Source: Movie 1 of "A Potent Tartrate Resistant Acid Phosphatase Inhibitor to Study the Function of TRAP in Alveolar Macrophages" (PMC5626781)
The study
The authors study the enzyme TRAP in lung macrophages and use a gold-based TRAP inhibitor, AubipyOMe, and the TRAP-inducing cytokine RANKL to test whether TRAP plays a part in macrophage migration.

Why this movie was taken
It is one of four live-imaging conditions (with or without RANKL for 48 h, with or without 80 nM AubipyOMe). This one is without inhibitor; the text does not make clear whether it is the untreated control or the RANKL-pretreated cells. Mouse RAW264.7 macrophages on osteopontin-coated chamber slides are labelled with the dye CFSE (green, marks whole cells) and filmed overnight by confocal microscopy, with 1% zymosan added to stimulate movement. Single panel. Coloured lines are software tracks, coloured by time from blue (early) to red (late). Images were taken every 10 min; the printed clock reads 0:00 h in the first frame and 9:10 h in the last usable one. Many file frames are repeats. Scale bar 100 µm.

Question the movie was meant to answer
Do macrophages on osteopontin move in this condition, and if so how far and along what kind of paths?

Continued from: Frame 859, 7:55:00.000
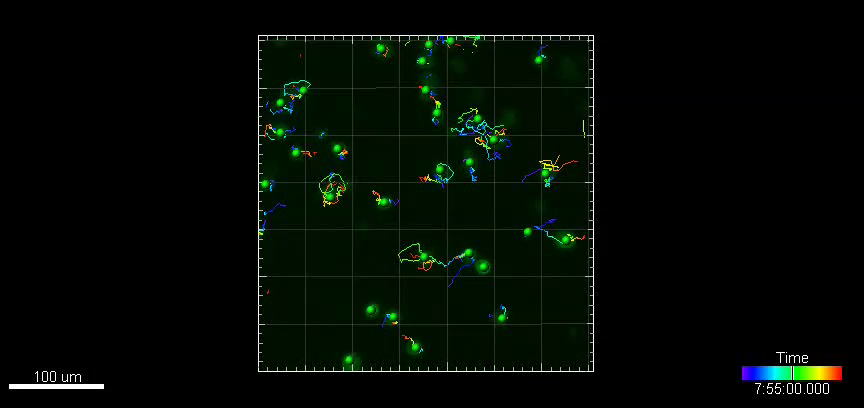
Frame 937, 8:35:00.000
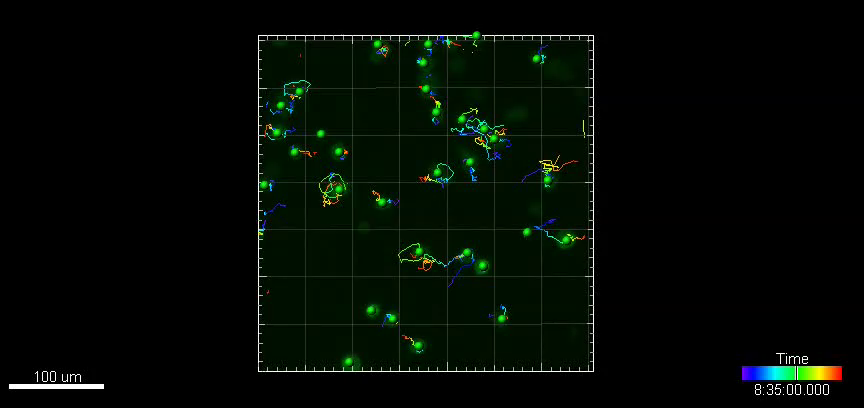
The macrophages are still mostly probing within about 5 µm, while two sustain fronts for most of the interval. The left-centre cell crawls about 13 µm, first rightward and then bending up across its circular track by 8:30, so its front keeps shifting around the cell edge rather than collapsing. In the upper-right group, one cell moves about 10 to 13 µm toward a groupmate, faster after 8:20, closing the gap from about 27 to 14 µm. The groupmate stays put, so this could be attraction or chance. A marker appears at the upper left of the group at 8:15, near dim glow left by a cell unmarked since about 7:40, so it is probably that cell redetected. The unmarked dim macrophage to the right of the group drifts on by about 8 µm, first up and then right.

In the lower centre, the reversed cell stalls until 8:15, then moves about 7 to 8 µm up and left, as if it had repolarised near its old heading. The isolated right-hand cell drops about 7 µm, reversing its last move, so its path adds little net distance.

A second marker beside the left-centre cell lasts only from 8:10 to 8:15, so division is not shown. The left-border marker returns and vanishes again, which still fits a cell straddling the edge.

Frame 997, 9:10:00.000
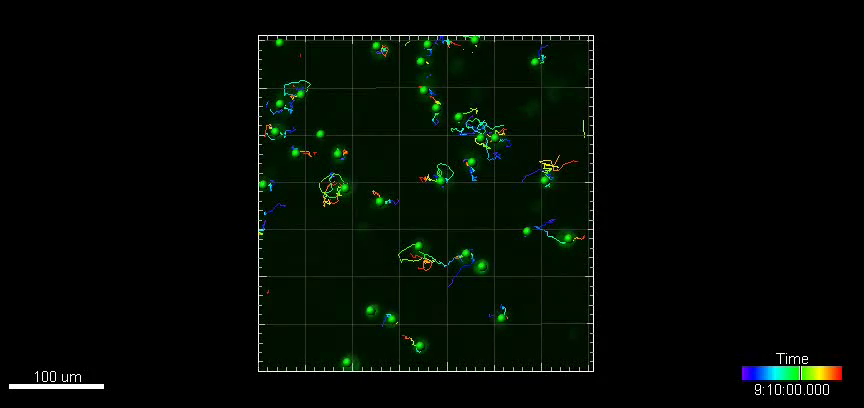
The macrophages end as they began, with most probing within about 5 µm and a few moving independently. The longest move is by the unmarked, dim macrophage beyond the upper-right group: its broad CFSE patch travels about 18 µm up and right, near 0.5 µm/min, away from the group. It is blurred, so it may be crawling as a thin, spread cell or drifting loosely above the substrate. Within the group, one cell steadily moves about 9 to 10 µm downward, roughly 0.3 µm/min, passing around a stationary neighbour while staying about 14 µm away. This weakens simple attraction, since the gap no longer closes. The central cell drops about 8 µm, mostly by 8:45, then stalls, while the lower-centre cell gains about 6 µm upward, faster near the end. A marker appears near the upper-left edge at 9:05; arrival and late detection cannot be separated.

So macrophages here do move on osteopontin, mainly along winding, stop-and-go paths with little shared direction, as expected if each renews and loses its own front. The yellow-to-red track segments lie after 9:10, so those movements remain untested. Without the inhibitor comparison, this movie cannot show whether TRAP drives the crawling.

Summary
RAW264.7 macrophages crawl by pushing out an actin-driven front, gripping osteopontin through adhesion receptors (probably αv integrins and CD44) and contracting the rear. TRAP removes phosphates from osteopontin; in osteoclasts this favours detachment and migration (PMC5602878), and human macrophages with less TRAP migrate less on osteopontin (PMC9779928). This movie shows cell positions, not protrusions, adhesions or enzyme activity. Most cells shifted under about 5 µm per half hour, typically about 2 µm, while a few moved in bursts. Early movers set off by 0:25 at about 0.4 µm/min, and the isolated right-hand cell went roughly 30 µm by 1:45. From about 2:30 to 5:00 fewer cells made long pushes, though the typical cell changed little. Near 3:15 a lower-centre cell probably reversed, and with pauses it ended about 50 µm away by 9:10. An upper-right cell advanced about 18 µm between 4:50 and 5:25, the last step across a marker dropout. An upper-left cell curved around a loop from about 3:45 to 7:10, and a left-centre cell began a winding path after 6:50. One macrophage that lost its marker by 7:20 remained visible as a dim patch that moved about 30 µm by 9:10. Cells started, turned and stopped out of step, as expected if each controls its own polarity.

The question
Partly answered. Macrophages on osteopontin do move here, but unevenly. Comparing 0:00 with 9:10, three cells at the bottom of the field end within about 2 µm of their start, many others are displaced by a few to about 20 µm, and a few travel roughly 25 to 50 µm; the median of 27 cells followed throughout is about 9 µm. Paths wind, pause, loop and reverse, with no shared direction. The clearest frames are 0:25, 1:45, 3:45, 5:25, 6:35 and 9:10. Marker dropouts and merging of touching cells make some identities uncertain, and at least one unmarked cell kept moving, so cells that lose their markers are under-counted. The clock steps by 5 minutes although the stated interval is 10; if the interval is right, all rates halve. Movement after 9:10 is not seen. Without the RANKL and inhibitor conditions, the movie cannot show TRAP's role.

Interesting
1. Neighbours on the same substrate differ strongly: three bottom cells stay put for 9 h while others travel tens of micrometres. Differences in adhesion, zymosan uptake or TRAP level could explain this. I am confident of the difference, not its cause. Labelled zymosan, a paxillin reporter and a TRAP activity stain on the tracked cells would test it.

2. Some cells resume near their old heading after pausing, notably the lower-centre cells (1:25, 6:05) and, after a short pause, the lower right cell (2:40). This could mean that polarity outlasts movement. Moderately unsure, since other cells reverse. Turning angles before and after pauses, compared with shuffled headings and imaged with a Rac reporter, would test it.

3. The upper-left cell curves around a loop (4:20 to 7:10) and ends only about 6 µm from its start. Its front may shift steadily around the edge, trading distance for local search. I am fairly sure of the curve, unsure of the mechanism. Faster imaging of F-actin and myosin, with and without zymosan, would help.

